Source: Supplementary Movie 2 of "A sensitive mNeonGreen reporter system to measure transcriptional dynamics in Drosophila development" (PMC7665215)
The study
The authors build a fluorescent protein reporter to follow enhancer activity in living early Drosophila melanogaster embryos, and compare it with the established MS2-MCP RNA-labelling system.

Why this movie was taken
It is the MS2-MCP recording of the hunchback anterior (hb_ant) enhancer, used for that comparison. Females supplying Histone-RFP and MCP-GFP to the egg were crossed with males carrying hb_ant-DSCP-MS2-yellow (24 MS2 stem loops upstream of the yellow gene). MCP-GFP binds the RNA loops, so new transcripts gathered at the gene can appear as bright spots over a background of unbound MCP-GFP. Single panel: maximum projection of a confocal stack (15 images, 1.3 µm apart; 63× objective), with fluorescence, taken to be MCP-GFP, in false colours. The view covers one end of the embryo, presumably the anterior tip, at left. One stack per minute; the printed clock runs from -24 to 54 min. The paper sets time zero at the onset of nuclear cycle 14, when nuclear membranes reappear after division; presumably this clock does too. Scale bar 50 µm.

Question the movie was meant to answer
Where and when do MS2-MCP spots driven by this enhancer appear in the imaged region, and how do they change over time?

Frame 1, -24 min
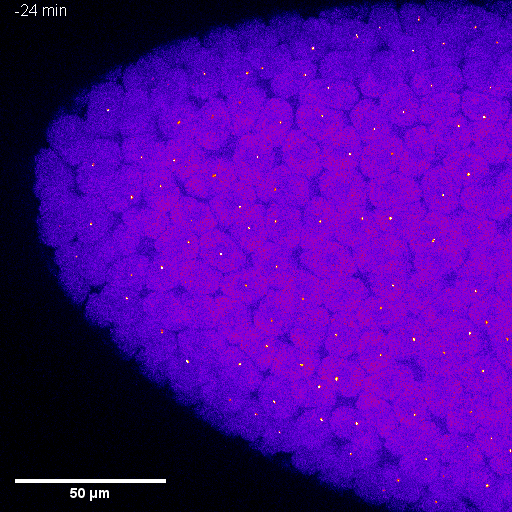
The early Drosophila embryo is a syncytium: its nuclei share one cytoplasm and divide nearly synchronously just beneath the surface, with cell membranes closing around them only during cycle 14. In other work, the maternal Bicoid gradient, highest at the anterior, activates hunchback through its anterior enhancer, helped by Zelda and Hunchback itself. Here that enhancer drives a paternal MS2-yellow transgene, and maternal MCP-GFP binds the nascent RNA loops. A spot therefore reports polymerases engaged on the gene at that moment, and it should fade once transcripts are finished and released. The experiment asks where and when this activity starts, stops and resumes across divisions.

The enhancer is already active 24 minutes before cycle 14. Many single, sharp MCP-GFP spots lie across the rounded surface domains, often one per domain, as expected from one reporter copy per nucleus. They reach close to the presumed anterior pole and show no posterior boundary within view. Their wide spacing and the large domains, probably nuclei with their surrounding cytoplasm, suggest interphase of an earlier cycle, probably 12, though Histone-RFP is not shown to confirm it. Spots differ in brightness, consistent with different numbers of nascent transcripts, and some domains lack one. The diffuse signal is unbound MCP-GFP, so it does not measure transcription.

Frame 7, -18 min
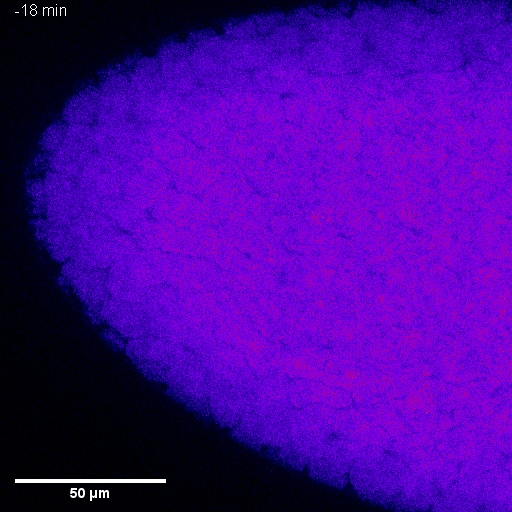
The embryo shuts the reporter off across the whole imaged region, most likely because its nuclei enter the mitosis that ends cycle 12. Spots are still plentiful at -23 min, thin out first beside the anterior pole at -22, and are nearly all gone by -21, with only a few dim ones farther back. In other work, condensing mitotic chromosomes stop new initiation and shed nascent transcripts, which would disperse each MCP-GFP spot. Loss starting at the pole fits the mitotic waves known to sweep inward from the embryo's ends.

The surface domains change too: the gaps between them narrow, and by -18 their outlines are indistinct, probably as the cortex reorganises during division. Unbound MCP-GFP remains throughout, so losing the reporter protein does not explain the silence. A division still under way at -18 leaves at most about 18 minutes for cycle 13, which is compatible with the usual length of roughly 15 (PMC4532966) and supports the earlier staging, although chromosomes are not shown. Transcription has not visibly resumed.

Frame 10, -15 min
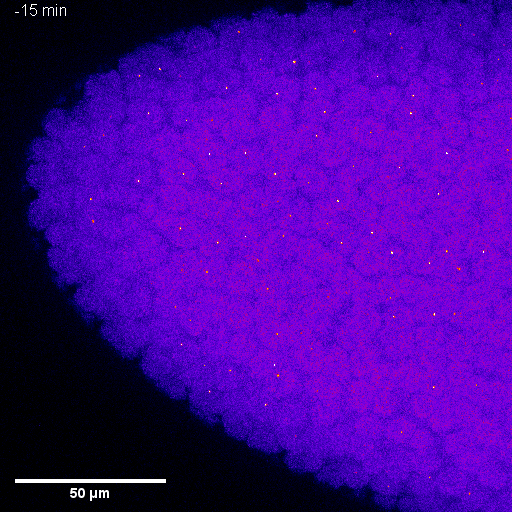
The nuclei switch hb_ant back on, most likely as they enter interphase of cycle 13. No clear spot is visible at -17 min. A few faint ones appear at -16, including two close together beside the anterior pole that persist to -15, when dozens are scattered across the imaged region. Restart is therefore fast once it begins. The early pair at the pole hints that nuclei there, which fell silent first, also restart first, but so few spots make this tentative.

Such speed suggests that activators rebind soon after chromosomes decondense; in other work, Bicoid and Zelda re-enter nuclei promptly after mitosis. Because the MS2 loops sit upstream of yellow, polymerases need to travel only a short way before MCP-GFP can mark the RNA. Many domains still lack a spot, probably because nuclei start at slightly different, partly random times. The surface domains have also regained rounded outlines, consistent with the cortex rebuilding around daughter nuclei.

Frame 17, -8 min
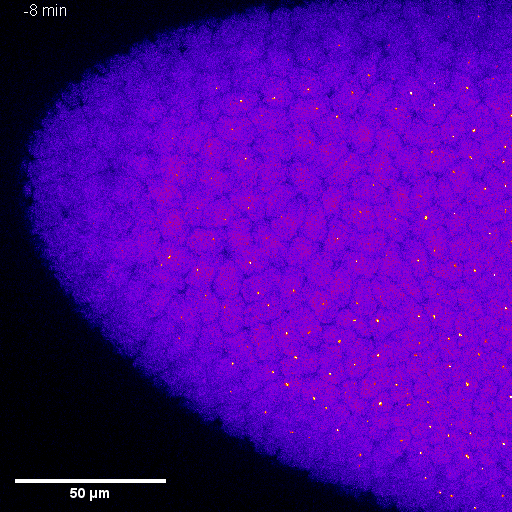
The nuclei run hb_ant through one full bout of cycle 13 transcription, then begin to shut it off from the anterior pole. From -14 to -10 min, spots become more numerous and many brighten, up to the pole, as more nuclei start and polymerases probably accumulate on each gene. About 170 are visible at once at -10, nearly twice the 90 or so before the division, as expected if nuclei have doubled and a similar share of them transcribes.

Between -9 and -8, nuclei within roughly 45 µm of the pole lose almost all their spots. Farther back most still transcribe, but one flank has lost about a third of its spots while the other has lost only a tenth. The shutdown front therefore probably runs obliquely. Loss from the pole repeats the order of the previous shutdown, strengthening the case for a mitotic wave. The flattening scalloped edge also fits cortical reorganisation at division. Torso signalling can repress hunchback at the anterior tip in other work, but such an abrupt, recurring loss fits mitosis better; if so, the remaining spots should soon vanish too. The reporter thus had only about seven minutes near the pole to make RNA, close to the duration reported in cycle 13 elsewhere (PMC5515579).

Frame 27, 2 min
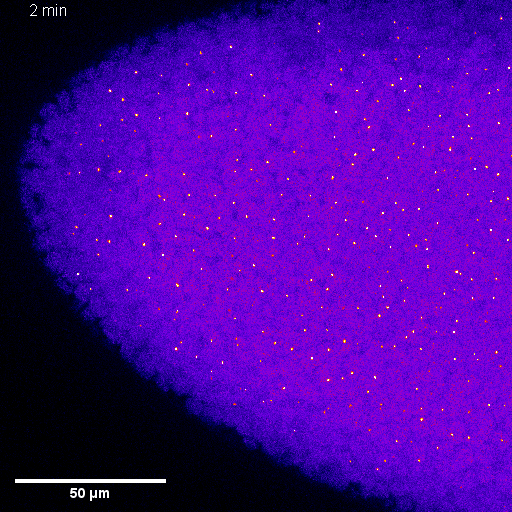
The nuclei complete the shutdown and restart hb_ant, this time in what the clock and closer spot spacing identify as cycle 14. At -7 min about two dozen spots remain, nearly all far from the pole on one flank, and by -6 none is left, as a mitotic wave predicts. None is clear at -5 or -3. A few faint ones return at -1, mostly toward the pole. By 0 they are widespread but still sparse in the region that fell silent last, and by 2 min they are numerous and bright across the view, up to the pole.

The restart thus follows the order of the shutdown, so each nucleus probably resumes a fixed time after its own mitosis. Early return at the pole argues against lasting Torso repression there so far, and early exit from mitosis would also explain spots just before time zero. Rapid return fits activators rebinding as chromatin decondenses, with more polymerases loading each minute.

The silence lasts roughly six minutes, similar to the last. Restart to restart spans about 15 minutes, a fair estimate of cycle 13 here. Smaller, rounded bulges along the edge fit cortex rebuilding around more numerous nuclei.

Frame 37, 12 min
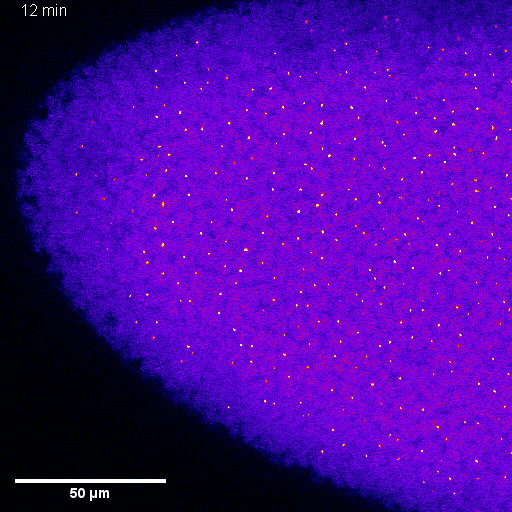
The nuclei keep hb_ant active across most of the imaged region for at least ten minutes of cycle 14, longer than the roughly seven-minute bout near the pole in cycle 13. Spots rise from about 270 at 2 min to a peak of about 330 at 8, again close to double the cycle 13 maximum, so a similar share of the doubled nuclei is probably transcribing. Behind the pole many are brighter than at 2 min, consistent with more polymerases occupying each gene. With no mitosis due in cycle 14, nothing cuts transcription short. Some spots hold nearly the same position for minutes, so those genes keep being transcribed.

At the tip, activity starts to weaken only late in this interval. Nuclei within roughly 40 µm of the pole keep about 15 spots until 9 or 10 min, but by 12 only about 11 remain, and these are dimmer. This gradual, partial decline beside active neighbours does not resemble the earlier mitotic shutdowns. Torso-dependent repression of Bicoid targets, which seemed unlikely at 2 min, is now more plausible, though Torso activity is not shown. Curvature or focus at the tip lowers detection there, but bright spots were visible in the same place minutes earlier.

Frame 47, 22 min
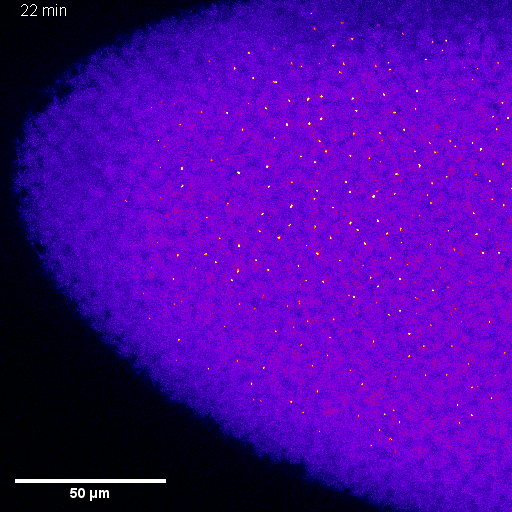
The anterior tip silences hb_ant almost completely, and nuclei farther back begin to wind it down. The roughly 11 spots left within 40 µm of the pole at 12 min disappear one after another. None remains there at 18, and only an occasional isolated one follows. The active zone's front edge has also thinned and retreated somewhat posteriorly. Elsewhere spots become fewer and somewhat dimmer. The total falls from about 310 to 220, and one flank loses about a third of its spots while the other loses far fewer. Scattered bright ones remain, so some genes still carry many polymerases.

This decline takes minutes, without the sweeping loss seen at mitosis. It probably reflects fewer or weaker bursts, with existing transcripts finishing and releasing their MCP-GFP. The tip's silence fits Torso-dependent repression; in other work ERK activity at the poles strengthens into cycle 14 and spreads about 50 µm beyond active Torso (PMC11741313). The cause of the broader decline is open. In fixed embryos, early hunchback transcription stops within about eight minutes of entering cycle 14 while the nuclear Bicoid gradient is still largely intact, and it does so evenly (PMC3639989). This reporter lasts longer and stops region by region, so it need not follow the same control. Bleaching could hide weak spots, but the persisting bright ones and steady diffuse MCP-GFP argue against it as the main cause.

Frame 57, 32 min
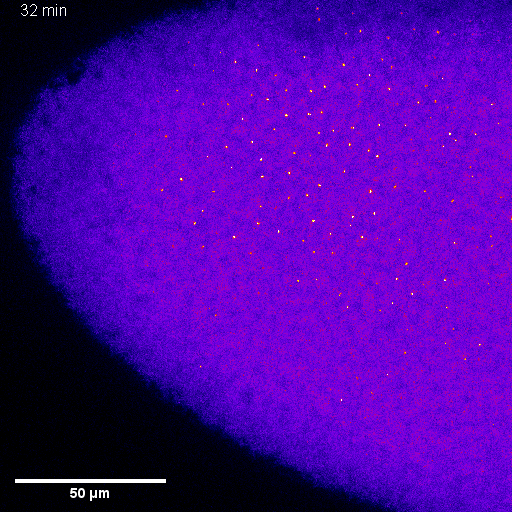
The embryo is narrowing hb_ant activity to a smaller territory, and it does so unevenly. Spots fall from about 220 at 22 min to about 125 at 32. One flank, which began to decline earlier, loses spots steadily throughout and keeps only about 40 of nearly 100, while the opposite flank keeps about three quarters of its own. The posterior part of the view is sparser too, at about half its earlier number. Active nuclei are now concentrated toward the middle and the stronger flank, and clear spots begin roughly 50 µm from the pole.

Within this zone some genes stay busy: one spot near its front edge persists for the whole ten minutes, while its neighbour fades around 29 min. Nuclei thus appear to switch off individually, probably as bursts end without replacement.

Bicoid's head-to-tail gradient alone would not predict a difference between flanks. The declining flank was the last to enter and leave the division before cycle 14, so its nuclei are not simply ahead in the cycle. Dorsoventral inputs could cause the difference, but the embryo's orientation is not given. Diffuse MCP-GFP remains on the quieter flank, so reporter-protein loss is unlikely, though imaging depth could exaggerate the asymmetry.

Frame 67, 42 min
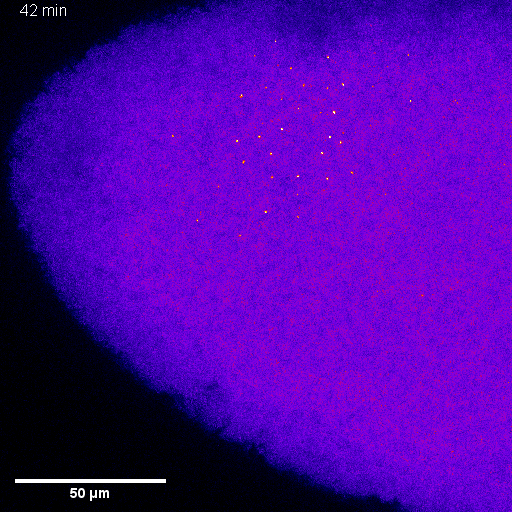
The embryo now confines hb_ant activity to a compact patch of nuclei, roughly 70 to 115 µm from the pole, between the middle and the still-active flank. The fastest loss comes between 35 and 37 min: spots behind the patch fall by half, from about 34 to 17, and those on the quieter flank from about 20 to five. By 42 only about three are left in each area, and about 30 clear spots remain in all. Such quick loss fits initiation stopping and engaged polymerases finishing their transcripts; in other work a similar yellow reporter runs off within about four minutes once Bicoid activity is switched off (PMC5515579).

Inside the patch the number also falls by about half, but the spots that remain are about as bright as before, so some nuclei keep firing rather than all weakening together. One gene in the nearly silent area behind the patch stays bright from 35 to 41 min and dims at 42. MCP-GFP can therefore still report transcription there, which weakens imaging depth or bleaching as the main cause.

The retreat of the posterior limit fits declining Bicoid, but the silent tip and the asymmetry probably require local repression or dorsoventral inputs, neither of which is shown.

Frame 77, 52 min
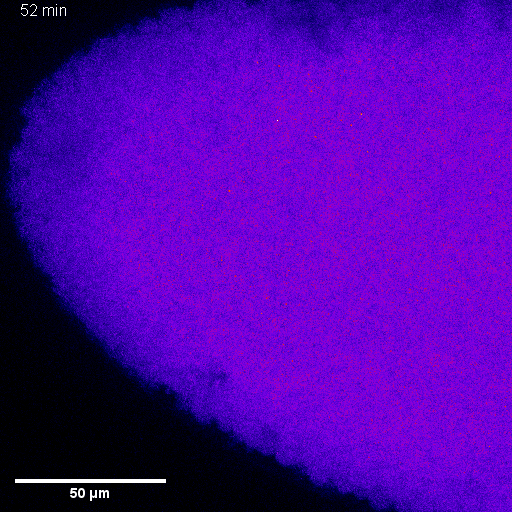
The embryo now switches hb_ant off in its last active patch, ending the enhancer's main cycle 14 output in this region. Of about 30 clear spots at 42 min, roughly half are left at 44–45 and about ten at 47. By 49 only a few dim ones persist, and those at 52 are too faint and few to tell weak transcription from background noise. The surviving spots also dim from about 45 min, so genes now carry fewer polymerases as well as switching off.

The patch thins throughout rather than being swept from one side, so nuclei probably stop at different times as their final bursts end. What appears to be one gene toward the quieter flank is bright at 42 min, weak or lost at 43–44, bright again at 45–46 and weak by 47, as a last burst would look. Diffuse MCP-GFP remains steady, so probe loss is unlikely, although deeper or weaker foci could be missed.

No mitosis is expected here. Falling nuclear Bicoid may contribute, since in other work its peak level declines steadily through cycle 14 (PMC3639989), but an anterior-high gradient alone does not explain why the last activity lies behind a long-silent tip and on one flank. The finely notched margin is consistent with late cellularisation, but membranes are unlabelled.

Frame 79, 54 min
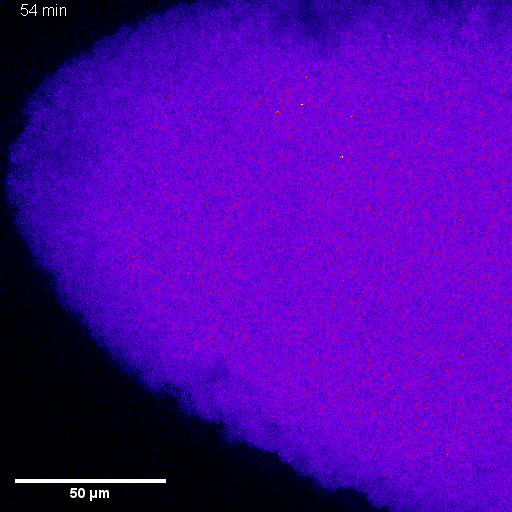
The embryo holds hb_ant nearly off, with at most a trickle of transcription left in the former active patch. A handful of mostly weak MCP-GFP spots remain, mostly about 90–115 µm from the pole. Several reappear at matching positions from minute to minute once the embryo's slight drift is allowed for, and single-frame noise would not do that. Some are therefore probably genes still carrying a few polymerases. They are too few and faint to suggest reactivation, and isolated specks elsewhere could still be noise.

Elsewhere no clear activity returns, and diffuse MCP-GFP persists, which fits enhancer shutdown better than probe loss. Across the movie, the earlier silences ended within minutes as nuclei left mitosis. This one developed gradually within cycle 14, probably through lost activation and local repression. Whether hb_ant resumes later lies beyond the recording.

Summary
In the syncytial embryo, maternal activators, chiefly Bicoid in other work, drive hb_ant in many nuclei, while division repeatedly interrupts transcription. MCP-GFP spots mark genes carrying nascent RNA. The nuclei are already transcribing at -24 min, probably in cycle 12, and fall silent by about -21. They restart at -16 to -15, and spots become more numerous and brighter until -10. The anterior pole shuts off first at -9 to -8, and the rest follows by -6, as expected of a mitotic wave. Activity returns from -1 and is widespread by 2 min, in cycle 14. Peak spot number roughly doubles with each division, from about 90 to 170 to 330, so a similar share of nuclei probably transcribes each time.

With no further division expected, nuclei then stop gradually and by region. The tip weakens from about 10 min and is silent by 18. One flank keeps under half of its 22 min spots at 32 and only a few at 37, and by 42 about 30 spots remain, mostly in a patch behind the tip. Only a few mostly weak spots persist at 54. Falling Bicoid and local repression may contribute, but neither is shown, and early hunchback transcription can stop while nuclear Bicoid is largely intact (PMC3639989).

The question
The movie answers this clearly for the imaged region, but only partly for the whole hb_ant domain. Spots appear across nearly the whole view, up to the pole, at -24 min and again in the next two cycles. They vanish around -21 to -17 and -6 to -3 and return within minutes. In cycle 14 they peak near 8 min, are absent from the tip from about 18, mostly confined to a patch about 70–115 µm from the pole at 42, and nearly gone by 54. The early posterior boundary lies outside the view, nuclei and divisions are not shown, and weak or deep spots may be missed. This is one embryo, and the comparison with the protein reporter is not shown.

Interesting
1. One flank switches off earlier, and the last main patch is off-centre. That flank was the last to divide before cycle 14, so its nuclei are not simply ahead in time. Dorsoventral inputs could modify hb_ant, although Hunchback protein responds to Bicoid similarly on the dorsal and ventral sides early in cycle 14 (PMC2919471); embryo tilt or imaging depth could contribute. Confidence is moderate for the pattern and low for the cause. Image embryos of known orientation, then dorsoventral mutants such as dorsal.

2. The tip restarts promptly in cycle 14, weakens from about 10 min and is silent by 18 while neighbours stay active. Torso signalling may take that long to repress hb_ant, or the tip may lose activators sooner. Confidence is high for the loss of visible spots and moderate for Torso. Record the reporter in torso mutants alongside an ERK activity sensor.

3. The pole shuts off first at both divisions and seems to restart first. At the second, the area that falls silent last, on one flank far from the pole, also restarts last. Each nucleus may therefore keep a similar transcription window, shifted by the mitotic wave. Confidence is fairly high for shutdown and moderate for the cycle 14 restart, but low for the earlier restart, given one stack per minute and few early spots. Use faster imaging with Histone-RFP to time each gene from its own mitosis.

